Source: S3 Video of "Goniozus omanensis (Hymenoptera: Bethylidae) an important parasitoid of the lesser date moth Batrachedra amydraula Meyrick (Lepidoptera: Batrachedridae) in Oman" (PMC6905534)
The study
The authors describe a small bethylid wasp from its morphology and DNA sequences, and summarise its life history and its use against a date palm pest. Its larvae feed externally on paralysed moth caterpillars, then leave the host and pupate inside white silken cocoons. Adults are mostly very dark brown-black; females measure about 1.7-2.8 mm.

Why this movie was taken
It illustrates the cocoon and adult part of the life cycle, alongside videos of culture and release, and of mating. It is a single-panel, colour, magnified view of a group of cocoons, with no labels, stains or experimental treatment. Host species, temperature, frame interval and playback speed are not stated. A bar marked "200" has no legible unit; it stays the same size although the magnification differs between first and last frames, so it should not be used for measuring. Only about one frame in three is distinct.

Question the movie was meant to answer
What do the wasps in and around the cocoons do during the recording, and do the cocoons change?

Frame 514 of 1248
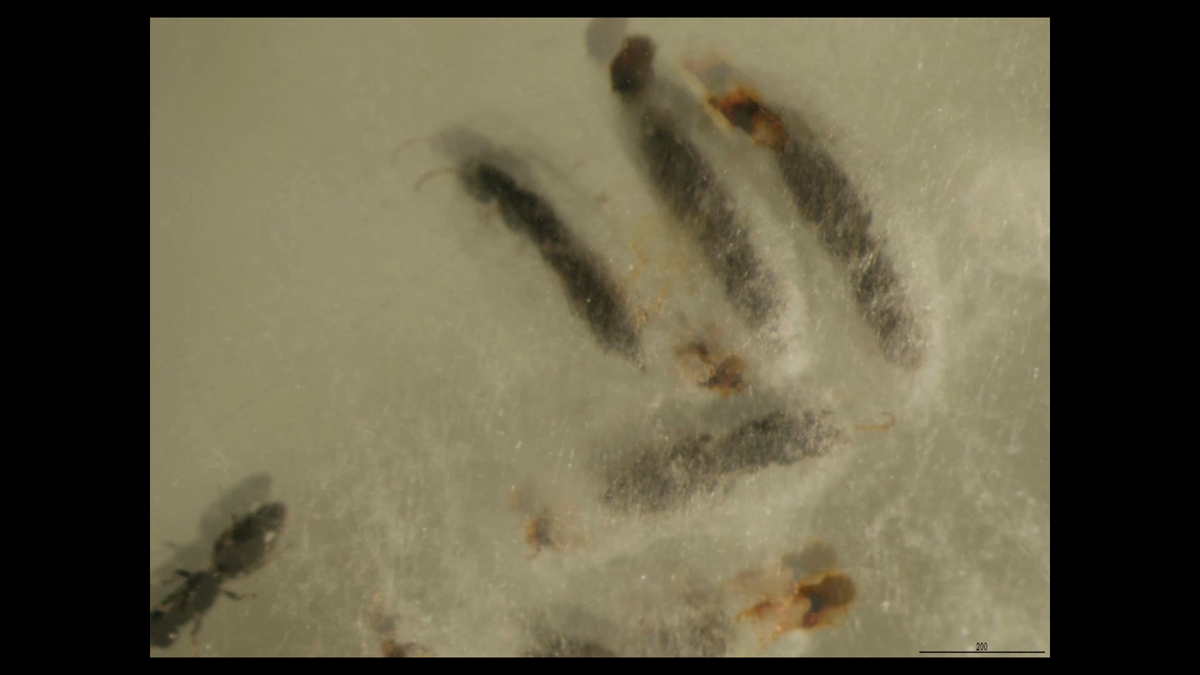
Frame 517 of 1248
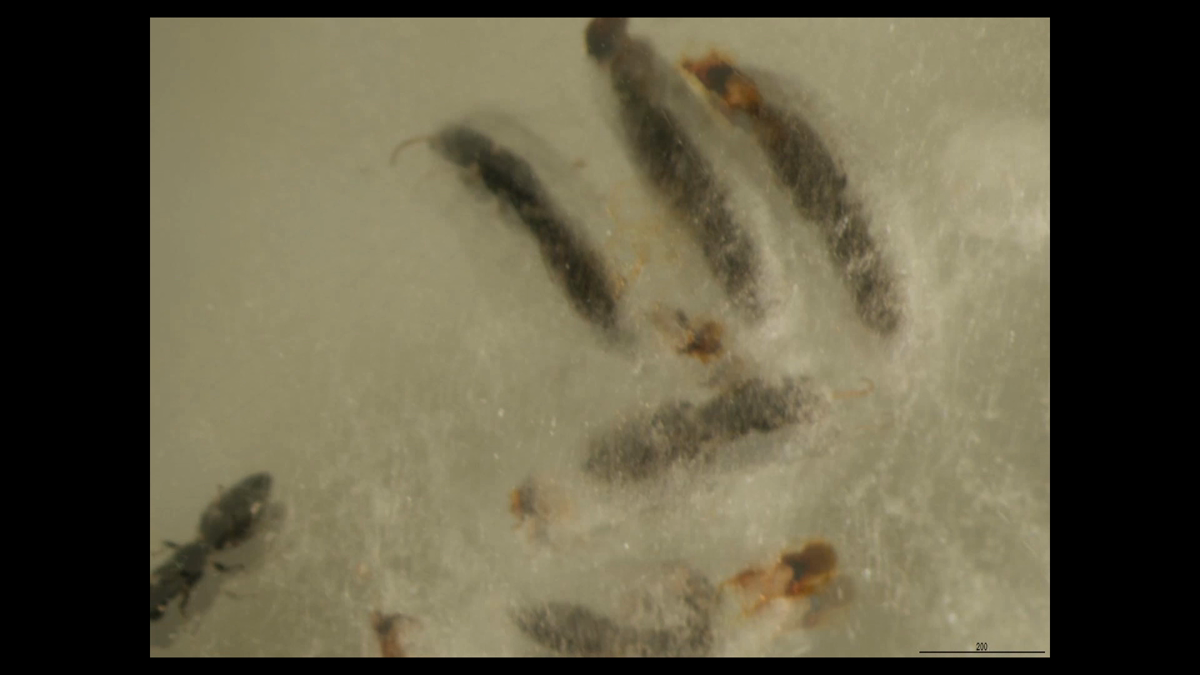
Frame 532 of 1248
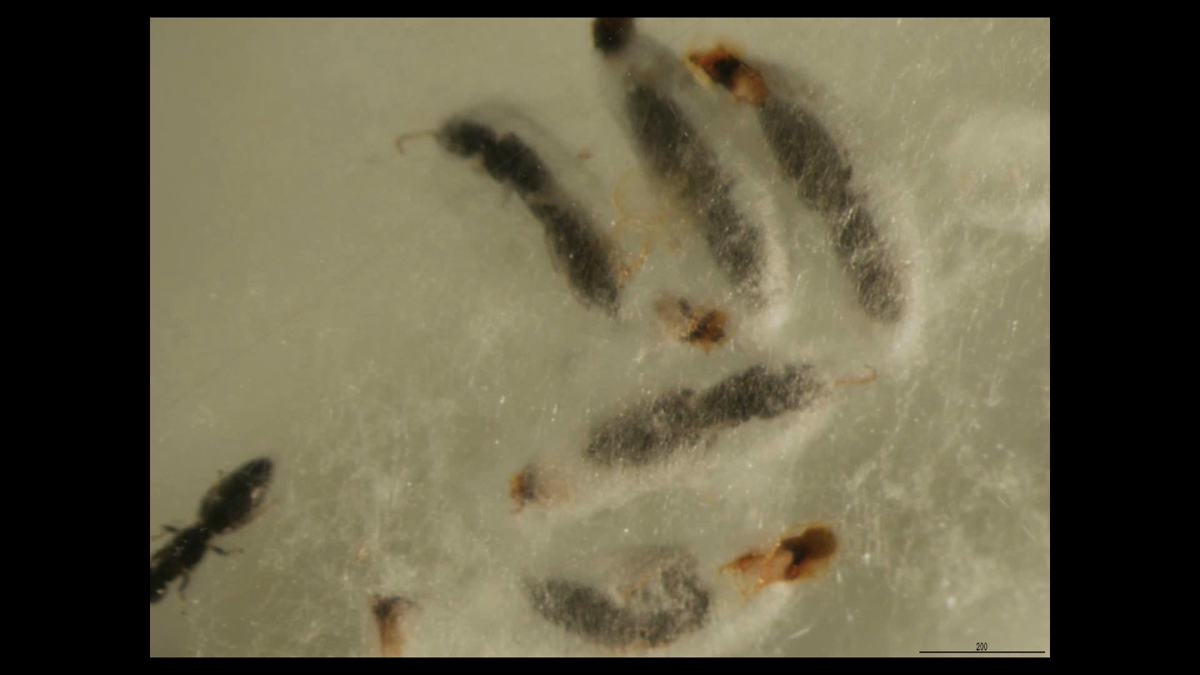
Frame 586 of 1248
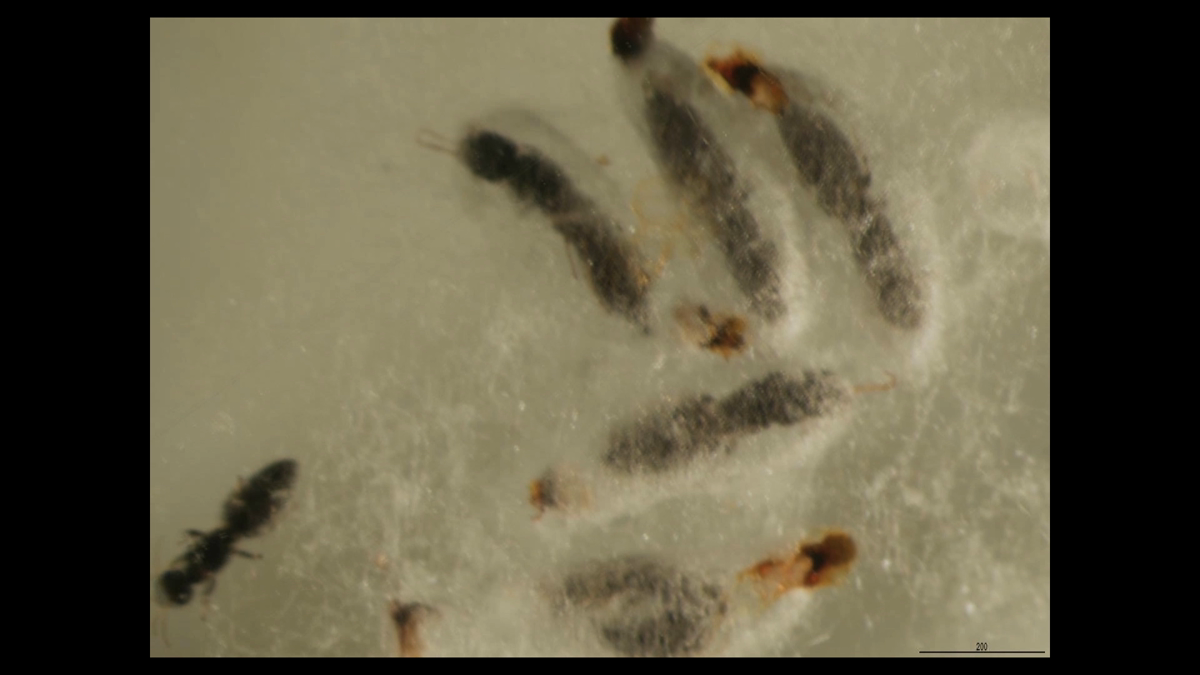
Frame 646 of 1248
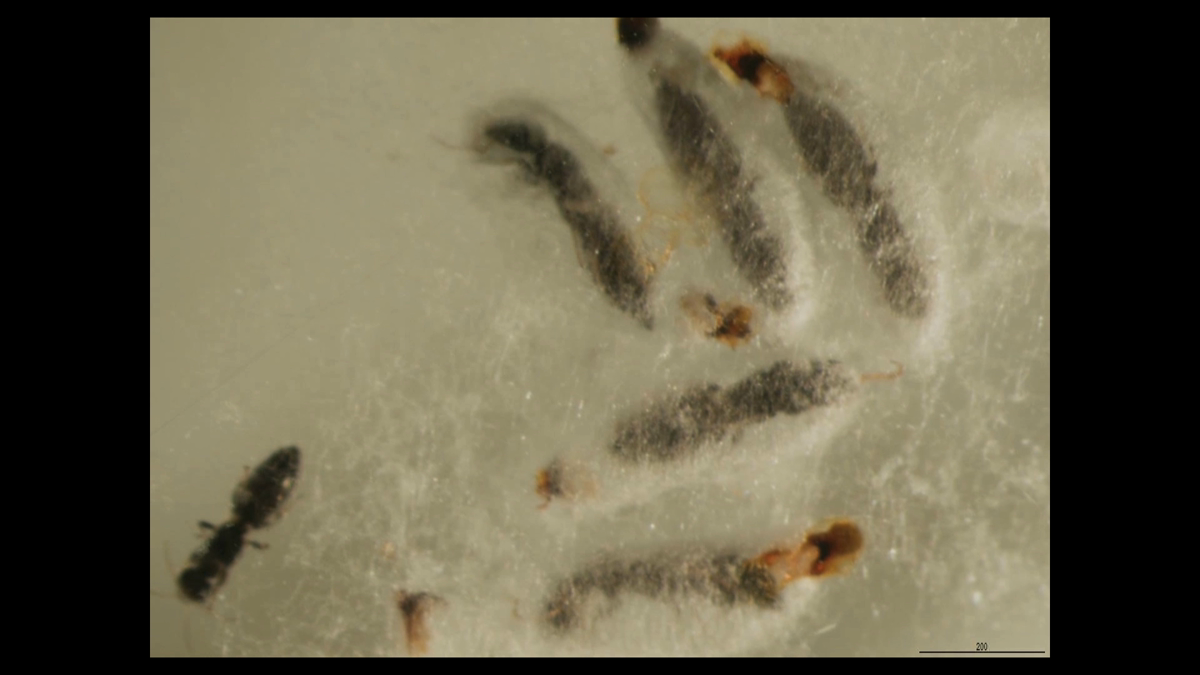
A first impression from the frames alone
An enclosed adult folds double and reverses end for end inside its cocoon. Frames show the body nearly straight against the waste, then curled (517-534), ring-like or doubled (570-586), unfolding (605) and straight again (646-676). Antennae then appear at the end away from the waste, where a narrow tip had shown before. The silk stays in place, so the wasp turns, not the cocoon. That a cocooned bethylid adult has room and flexibility for a full U-turn, and uses it shortly before putting its head out, is not covered by the background. Inference: adults can correct or choose their facing direction after pupation, so orientation at spinning need not fix the exit end. Alternatives are general restlessness, or a turn back after an earlier, unseen reversal.

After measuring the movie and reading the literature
A cocooned wasp folds and turns around
In one of five filmed cocoons, an adult parasitic wasp whose head lay at the waste end doubled over, swapped ends and then pushed its head out of the opposite end, where the tip of its abdomen had already been showing before the turn.

What cannot be tested comes first. The film does not show which end of the cocoon was opened first, by whom, or which way the wasp faced when it pupated, so why it turned stays open. The event is one reversal, in one of five cocooned wasps, in one movie. None was seen in the other four in sampled frames.

The turn itself is real. For the first 400 frames the end beside the orange waste is a rounded block on a narrow neck that nods at frames 256-268, which fits this species' head, although no antenna is visible there. The other end tapers to a black point. By frames 637-748 the places are exchanged: a pointed cone lies beside the waste, and antennae then the front of the head appear at the far end.

The head end leaves the waste at about frame 466, curls back, and runs along one wall while the abdomen runs along the other. With the picture registered on fixed landmarks, the head-side tip moves from x = 211 to 157 over frames 559-613 and the abdomen-side tip from 177 to 223 over 562-589. A curl that simply reopened would have sent both back. Dark area does not rise, so two wasps passing is unlikely. Weak points: the cocoon is mostly below the picture edge at about 439-514, the abdomen is partly cropped later, the automatic split mixes the arms outside those ranges, and width profiles did not tell head from tail.

Before the turn the abdomen tip showed beyond a pale silk band at the free end in 45 of 134 frames, in two bouts, at the place where the head later came through. I infer that this end was already open or very thin. The likeliest history is then a return: the wasp had faced that end, turned inward unseen, and was filmed turning back. Three of four neighbours also show head or antennae away from the nearest waste, one of these with its waste uncertainly assigned. Correction of a wrong pupal direction, restlessness, or entry from outside all remain possible; males of a related bethylid are reported to bite into females' cocoons.

The source paper titles the video as emergence; no passage found mentions turning, and the life-cycle figures show no cocooned adult. Ten searches found no printed case, but coverage of older natural history is poor. What is left is a clear, modest behavioural record: this adult could reverse inside its cocoon.

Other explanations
1) A curl that reopens with the same end at the waste (the first reader's refuter): rejected, about 3%. The upper tip continues leftward 211 to 157 while the lower withdraws 177 to 223, and the ends look different before and after.

2) The wasp pupated facing the waste and corrected itself (about 20%). For: head at the waste from frame 1. Against: free end apparently already open or thin in 45/134 frames; untested.

3) The wasp, or a brother, entered through the free end head first and turned to leave (about 15%). For: males of another bethylid bite into females' cocoons. Against: only one body seen, dark area not doubled; sex unknown.

4) The free end was never fully closed, or was opened by another wasp, and turning is general restlessness (about 20%). For: the wasp goes on bending afterwards and its abdomen tip was pushed out and withdrawn twice before. Against: no second reversal seen.

5) Two wasps sliding past each other (about 2%): continuous outline and dark area argue against.

6) Camera, zoom or frame blending (under 1%): registered landmarks stay put.

Items 2-4 and the return reading compete as the cause; items 1, 5 and 6 would remove the event.

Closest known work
Nearest opened paper: PMC4872219, Sclerodermus pupariae: males emerge first and bite a hole to enter females' cocoons. Same family, adults active at and in cocoons; no reversal described in the passages found. What is left as new is one adult bethylid filmed doubling over and swapping ends inside a cocoon.

PMC6905534 (opened): the source; same video, emergence named only.

PMC7598602 (opened): Sclerodermus males mate with females still in cocoons; no turning in the passages found.

PMC10261109 (opened): jumping cocooned ichneumonid larvae; different stage and movement.

Ten abstract searches found no account of adult bethylid reversal. Older Goniozus biology and solitary wasp and bee nest studies, where adults turning in cells may be described (a memory lead, not tested), are mostly outside this open collection.

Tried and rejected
Colour and area tracking of the waste in raw frames depended on zoom and was replaced by four-landmark registration. A first arm split included the picture edge and waste (right = 399 throughout, inflated areas) and was redone; the redone version still mixes the arms before 559 (upper) and after 592 (lower), and those values are not used. End-width profiles did not separate head from tail. A second reversal in this cocoon and reversals in the other four were looked for by eye in sampled frames and not seen. The figures for the paper's adult and life-cycle stages were checked and show no cocooned adult.

